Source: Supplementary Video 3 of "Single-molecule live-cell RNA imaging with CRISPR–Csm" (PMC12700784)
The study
The authors label unmodified endogenous mRNAs in living cells with a catalytically inactive, GFP-tagged CRISPR–Csm complex. Many guide RNAs tile the 3′ UTR of one transcript, so that a single mRNA carrying many complexes can appear as a diffraction-limited spot.

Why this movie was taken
It follows MAP1B mRNA, which encodes a microtubule-associated protein, in live human U2OS cells treated with the translation elongation inhibitor puromycin (275 µM, 60 min at 37 °C before imaging). Cells were nucleofected with the Csm plasmid and two guide-array plasmids (48 guides in total) about 48 h earlier. Single greyscale panel, GFP channel, widefield microscope with a 100× objective. Bright spots are putative MAP1B mRNAs; complexes not bound to target give diffuse GFP signal. The Csm proteins carry no nuclear localization signal. The caption gives ten frames per second; the printed clock runs from 0.0 to 59.8 s. Scale bar 10 µm.

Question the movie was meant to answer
How do MAP1B mRNA spots behave, in position, movement and appearance, when translation is inhibited?

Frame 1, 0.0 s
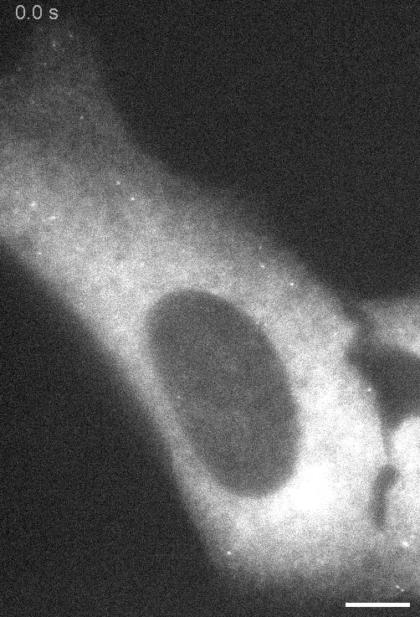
This U2OS cell carries MAP1B mRNA as separate RNA–protein particles in its cytoplasm. Normally such an mRNA is exported from the nucleus, loaded with ribosomes, and may diffuse, be anchored or travel on microtubule motors. Puromycin enters the ribosome as a tRNA mimic, prematurely releasing the nascent chain and, in other work, dismantling polysomes. The movie therefore tests which spot behaviours persist without normal elongation, and so do not need a nascent peptide or bound ribosomes.

An hour into treatment, the cell still has discrete, sparse putative MAP1B mRNAs. Several sit in the thin extension and along the cell margins, so peripheral spots are present despite the drug, although one frame cannot show whether they arrived before it. Their brightness varies, perhaps because guide occupancy, focus or the number of mRNAs per spot differs. A few look elongated, which could mean movement during the exposure or two close molecules.

Unbound Csm complexes fill the cytoplasm but are largely excluded from the smooth, oval nucleus, as expected without a localization signal. The brightest haze, beside the nucleus, probably reflects thicker cytoplasm and could hide dim mRNAs, so the apparent peripheral bias is uncertain. A faint spot over the nuclear margin could be inside, above or below it.

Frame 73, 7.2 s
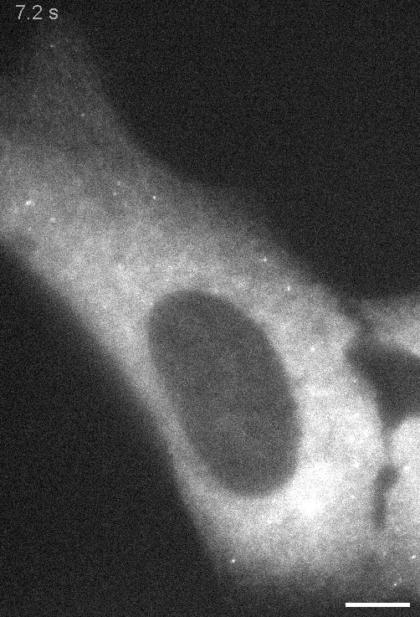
Without normal elongation, MAP1B mRNPs remain mobile, but how mobile differs between places in the cell. The particle near the lower margin wanders: it moves about 2 µm away within roughly a second, returns, then drifts out again, ending about 1.4 µm from its start. These reversals fit diffusion in a restricted space, perhaps thin cytoplasm with cytoskeletal obstacles, better than a sustained motor run, though short bidirectional motor steps remain possible. By contrast, two particles in the broad arm stay within about 1 µm of their starting places, suggesting anchoring or local crowding that probably does not require active translation.

The faint spot over the nuclear margin also keeps its site, flickering in brightness, so it is not an mRNA passing briefly through focus. It could be an mRNP held against or inside the nucleus, or immobile Csm above or below it. Other spots beside the nucleus come and go and cannot be tracked confidently. The diffuse Csm pool dims gradually, probably from photobleaching, so a lost spot need not mean mRNA decay. The nucleus stays depleted of Csm, and the cell outline barely changes, so whole-cell movement does not explain the particle motion.

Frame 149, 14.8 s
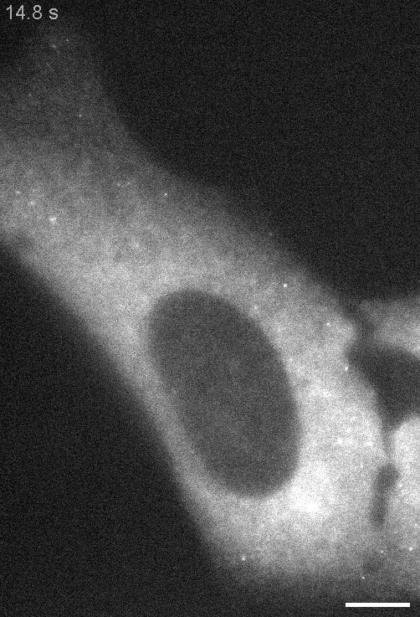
Two MAP1B mRNPs now make directed runs despite the elongation block, while others stay confined. On the edge opposite the lower margin, a dim particle wanders within about 2 µm until 11.7 s, then leaves along the cell edge toward the broad arm, covering roughly 4 µm by 14.8 s at about 1.3 µm/s. At the lower border with the neighbouring cell, another particle jiggles in place until about 11 s, slides roughly 4.5 µm in a nearly straight line, reaching about 2 µm/s, and stops by 14.6 s. Smooth motion without reversal after seconds of aimless wandering suggests capture by a microtubule motor, although no track is labelled and diffusion guided by a thin edge is not excluded.

The lower-margin particle moves about 1 µm out and back, jumps roughly 2 µm between 11.0 and 12.3 s, then barely shifts, which could reflect transient trapping or one brief motor step. In the broad arm, two sites stay occupied, probably by tethered or sterically trapped particles, although their relative brightness reverses, more easily explained by focal height than by changing guide occupancy. A spot that becomes clear at the margin by the intercellular gap could have moved laterally or come into focus. No mRNA export is visible.

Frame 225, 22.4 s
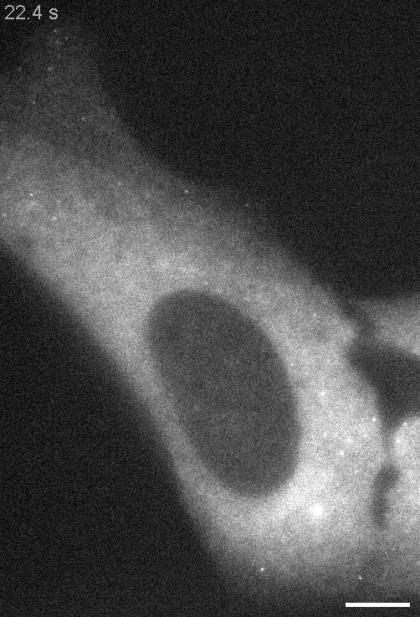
MAP1B mRNPs keep covering several micrometres despite the translation block, by both irregular and directed movement. The dim particle on the edge opposite the lower margin progresses about 6 µm farther toward the broad arm by 22.4 s: it runs until 16.5 s, stays within about 0.4 µm until 19.0 s, then sets off again along the edge at about 1 µm/s. Resuming in the same direction after a stop suits a motor that stalls or detaches and re-engages on peripheral microtubules, though edge-guided diffusion is not formally excluded. The particle that slid along the neighbour's border now stays within about 0.4 µm of where it stopped, as if delivered and then anchored.

The lower-margin particle moves about 3.5 µm between 16.1 and 18.6 s, then stays within roughly 1 µm of its new site. The arm particles keep nearly the same sites, and one spot beside the nucleus barely shifts from 16.1 s onward. Tethering and movement therefore probably both persist without normal elongation.

More puncta emerge between the nucleus and neighbouring cell, probably through focal changes and because the haze that saturated there has faded. The compact bright patch by the nucleus, uncovered by the same fading, is too large for one mRNA and may be clustered or aggregated Csm.

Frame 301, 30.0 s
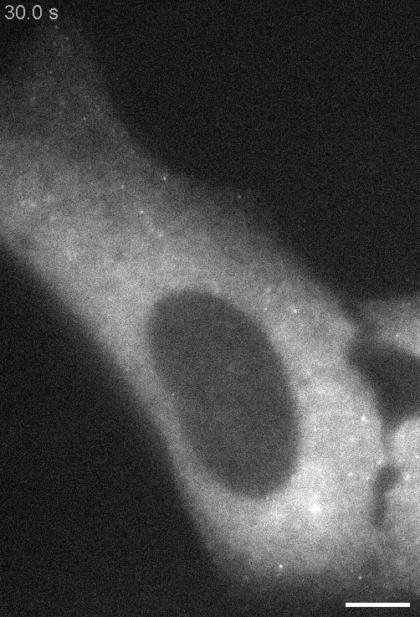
One MAP1B mRNP now reverses its run along the cell edge with elongation still blocked, the clearest sign so far of bidirectional transport. The dim edge particle advances nearly 6 µm toward the broad arm by 26.6 s, pauses until about 28 s, then retraces its route for almost 4 µm at about 1.7 µm/s, so by 30.0 s it lies less than 2 µm from where it was at 22.4 s. Fast, smooth movement both ways along one line suggests opposing motors, or one motor on antiparallel microtubules; neither motor nor track is labelled.

A brighter particle ahead of it on the same edge barely moves until about 26 s, jumps some 3 µm toward the broad arm, then wanders. The lower-margin particle shifts about 2.5 µm by 23.7 s, stays within roughly 1 µm until 27.5 s, is not distinct at 28.7 s, and reappears about 2.5 µm away, which suits intermittent trapping. The spot at the neighbour's border does not measurably shift; having travelled there earlier, it is probably an anchored mRNP, not Csm stuck to the coverslip.

The arm particles dim and blur, probably through defocus and bleaching, but their sites stay occupied. Brief spots appear at the nuclear rim, but none is seen crossing it, so export remains undemonstrated.

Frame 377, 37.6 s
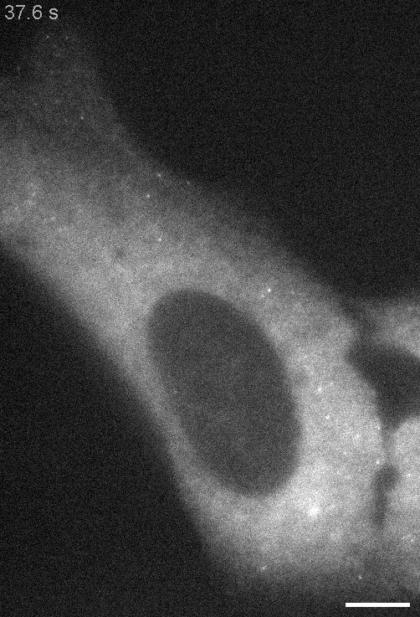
The MAP1B mRNP that had reversed now turns again and makes a longer directed run, so long-range transport probably does not need normal elongation. After backing up slightly more, it hardly moves from 30.4 to about 32.3 s, then slides along the same edge toward the broad arm, past its earlier turning point: roughly 9 µm in under 5 s, before pausing at about 37 s. Nearly 2 µm/s, with almost no sideways or backward movement, favours a microtubule motor over edge-guided diffusion, though tracks and motor type are unseen. In mouse fibroblasts, other mRNAs move toward protrusions with the kinesin KIF1C at about 2.6 µm/s (PMC8594469), so the speed is reasonable for a motor. Ahead of it on the same edge, another mRNP stays within about 1 µm, so neighbours behave differently.

Beside the nucleus, one particle holds its site to within about 0.3 µm from 31.3 s, probably tethered, while spots around it shift by micrometres or change identity. The lower-margin particle moves nearly 3 µm by 32.5 s and ends close to that new site, again move-and-pause. Csm remains depleted from the nucleus, and no export is visible.

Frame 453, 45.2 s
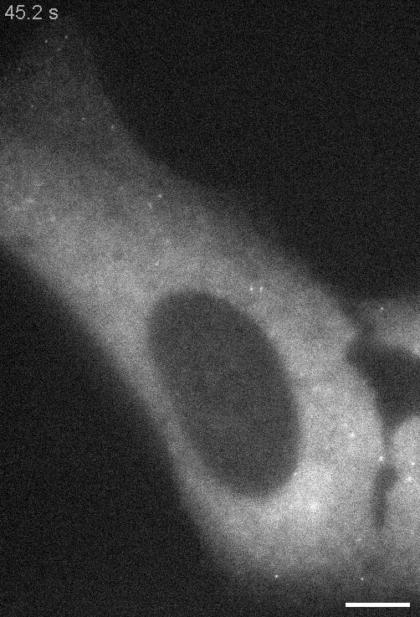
The running MAP1B mRNP continues along the cell edge, strengthening the case for motor transport without normal elongation. It sets off again just after 37.6 s, passes the slower mRNP ahead of it at about 39.4 s, keeping roughly 1.5 µm to its outer side, and rounds the inward curve of the edge toward the thin extension. It covers about 15 µm by 45.2 s, near 2 µm/s without reversal, and is still moving. The two particles stay separate as they pass, so the runner's identity is secure and the spot farther along the edge at 45.2 s is the same particle. A path that bends with the cell edge is expected of microtubules lying along it, though none is labelled. The slower neighbour creeps about 3 µm inward, so it is less firmly held than it first appeared.

Near the upper nuclear rim, one mRNP gives way to two about 1.5 µm apart. Two molecules may have separated, or a second may have entered focus.

The mRNP beside the nucleus holds its site within about 0.5 µm through 42.7 s, consistent with tethering, then fades, so release, defocus and bleaching all remain possible. The lower-margin mRNP shifts only about 2.5 µm overall.

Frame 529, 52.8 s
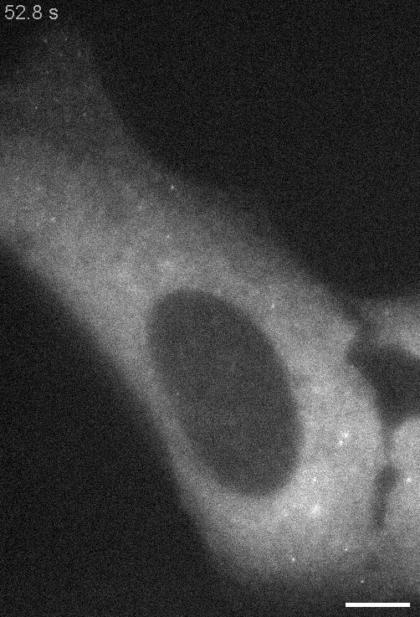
The running MAP1B mRNP enters the thin extension, so transport without normal elongation can carry one mRNP from beside the nucleus into a protrusion. It keeps going after 45.2 s, travelling about 12 µm in 7 s at roughly 1.8 µm/s, and pauses from about 52.1 s well inside the extension. Meanwhile the slower mRNP it overtook only wanders locally, so the run is not a flow of cytoplasm carrying everything along the edge.

Between the nucleus and neighbouring cell, one bright mRNP keeps within about 0.5 µm from 46.5 s, probably tethered. At 47.7 s it is elongated as a second particle overlaps it, and afterwards it is a single spot about 0.8 µm wide, nearly twice as bright in total as before, where the runner is about 0.45 µm wide. Two or more mRNAs probably sit together there, perhaps as a small RNA granule. Dimmer puncta come and go within a few micrometres, so local crowding does not immobilise everything there.

The pair near the upper nuclear rim closes to under 1 µm, then only one is distinct, drifting about 3 µm along the rim, which suggests chance neighbours. The lower-margin mRNP ends almost 4 µm inward, while the spot at the neighbour's border shifts by about 0.6 µm, so its anchor is not completely rigid.

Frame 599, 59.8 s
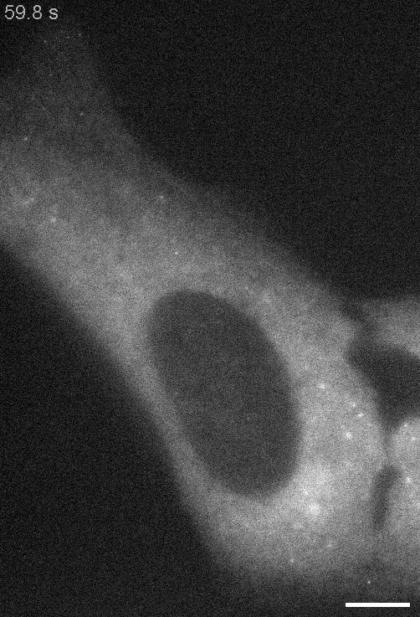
MAP1B mRNPs end the movie as running, held and wandering particles side by side, so normal elongation seems unnecessary for any of these states. The mRNP in the thin extension makes one more run, about 3 µm between 53.3 and 55.3 s, then stays within about 0.3 µm to the end. Transport followed by holding is how an mRNA could be delivered to a protrusion and anchored, although a pause of under 5 s cannot show lasting anchorage.

The bright mRNP between the nucleus and neighbouring cell stays within about 0.5 µm throughout, extending its hold to roughly 13 s. It remains wider than the single moving particles, consistent with a small cluster. A companion sits 1–2 µm away, merges or vanishes, then reappears, so contacts there are at least partly transient. An arm mRNP stays within about 0.3 µm; its tether is unseen, but the cytoskeleton or ER is plausible.

The lower-margin mRNP moves about 2.5 µm away and returns, and the slower cell-edge spot shifts only about 2 µm. The spot at the neighbour's border creeps about 1 µm, so its hold may be loosening.

A brief spot at the nuclear rim is not seen crossing. Without an untreated cell here, puromycin's effect on mobility cannot be measured.

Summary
MAP1B mRNPs in this U2OS cell persist as separate particles an hour after puromycin. In other work, the drug releases nascent chains and ribosomes from mRNA (PMC7490009, PMC4764586). Unbound Csm fills the cytoplasm but is largely excluded from the nucleus, so the spots report mainly cytoplasmic mRNAs.

The particles behave in three ways. Some are held: one arm site stays occupied nearly throughout, and a bright spot beside the nucleus keeps its place for roughly the last 13 s. Others wander and pause, such as the lower-margin particle, which shifts in jumps of 2–3.5 µm. A few run. One mRNP leaves the margin near the nucleus at 11.7 s, pauses, reverses for about 4 µm from 28 s, turns again at about 32 s, passes a slower neighbour, and reaches the thin extension by 55 s, about 45 µm in a straight line from where it began, at 1–2 µm/s while moving. Another slides about 4.5 µm along the neighbour's border between 11 and 14.6 s, then stays within about 0.4 µm for 30 s.

The diffuse Csm pool dims steadily, probably through bleaching; early on, the brightest perinuclear haze is saturated and hides spots. No mRNA is seen leaving the nucleus.

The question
The movie answers this partly. In position, putative MAP1B mRNAs occupy the arm, extension, margins and perinuclear cytoplasm throughout, and one travels from the cell body into the extension. In movement, held, wandering and directed particles coexist, so neither holding nor long-range travel seems to require normal elongation. In appearance, most spots stay small and separate, but some held ones beside the nucleus and in the neighbouring cell are wider and brighter than the moving ones, so may contain several mRNAs.

This movie has no untreated cell, so it cannot show whether puromycin changed any of these behaviours. In the companion movie of an untreated cell, held spots and straight runs of a few micrometres also occur, but one cell of each cannot give a drug effect. Nor does the movie confirm that translation stopped or that each spot is one mRNA.

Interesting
First, the running mRNP retraces its path before going on, while its neighbour on the same edge only wanders. Opposing motors, or one motor on antiparallel microtubules, would explain this. In mouse fibroblasts KIF1C carries other mRNAs to protrusions about 22 µm at 2.6 µm/s (PMC8594469). I am confident of the run and reversal and unsure of the motor. Labelled microtubules, nocodazole, and KIF1C or dynein inhibition would test it.

Second, the bright spot beside the nucleus nearly doubles its signal after another particle overlaps it at 47.7 s. It may be a small RNA granule, which another puromycin movie of the study is captioned as showing. A separate patch about 1.5 µm wide keeps its site, and could be aggregated Csm, a granule or autofluorescence. I am moderately sure that several mRNAs share the bright spot, not of the patch's identity. Non-targeting guides, MAP1B FISH and P-body markers would separate these.

Third, mRNPs can be held after arriving: the border particle and the runner both stop and stay, and one arm site is occupied for nearly the whole minute. This suggests a tether through the mRNA or its proteins and not the nascent chain. I am fairly sure of the sites, less that one molecule occupies the arm site throughout. ER and cytoskeleton co-imaging, with puromycin and harringtonine compared with untreated cells, would test this.

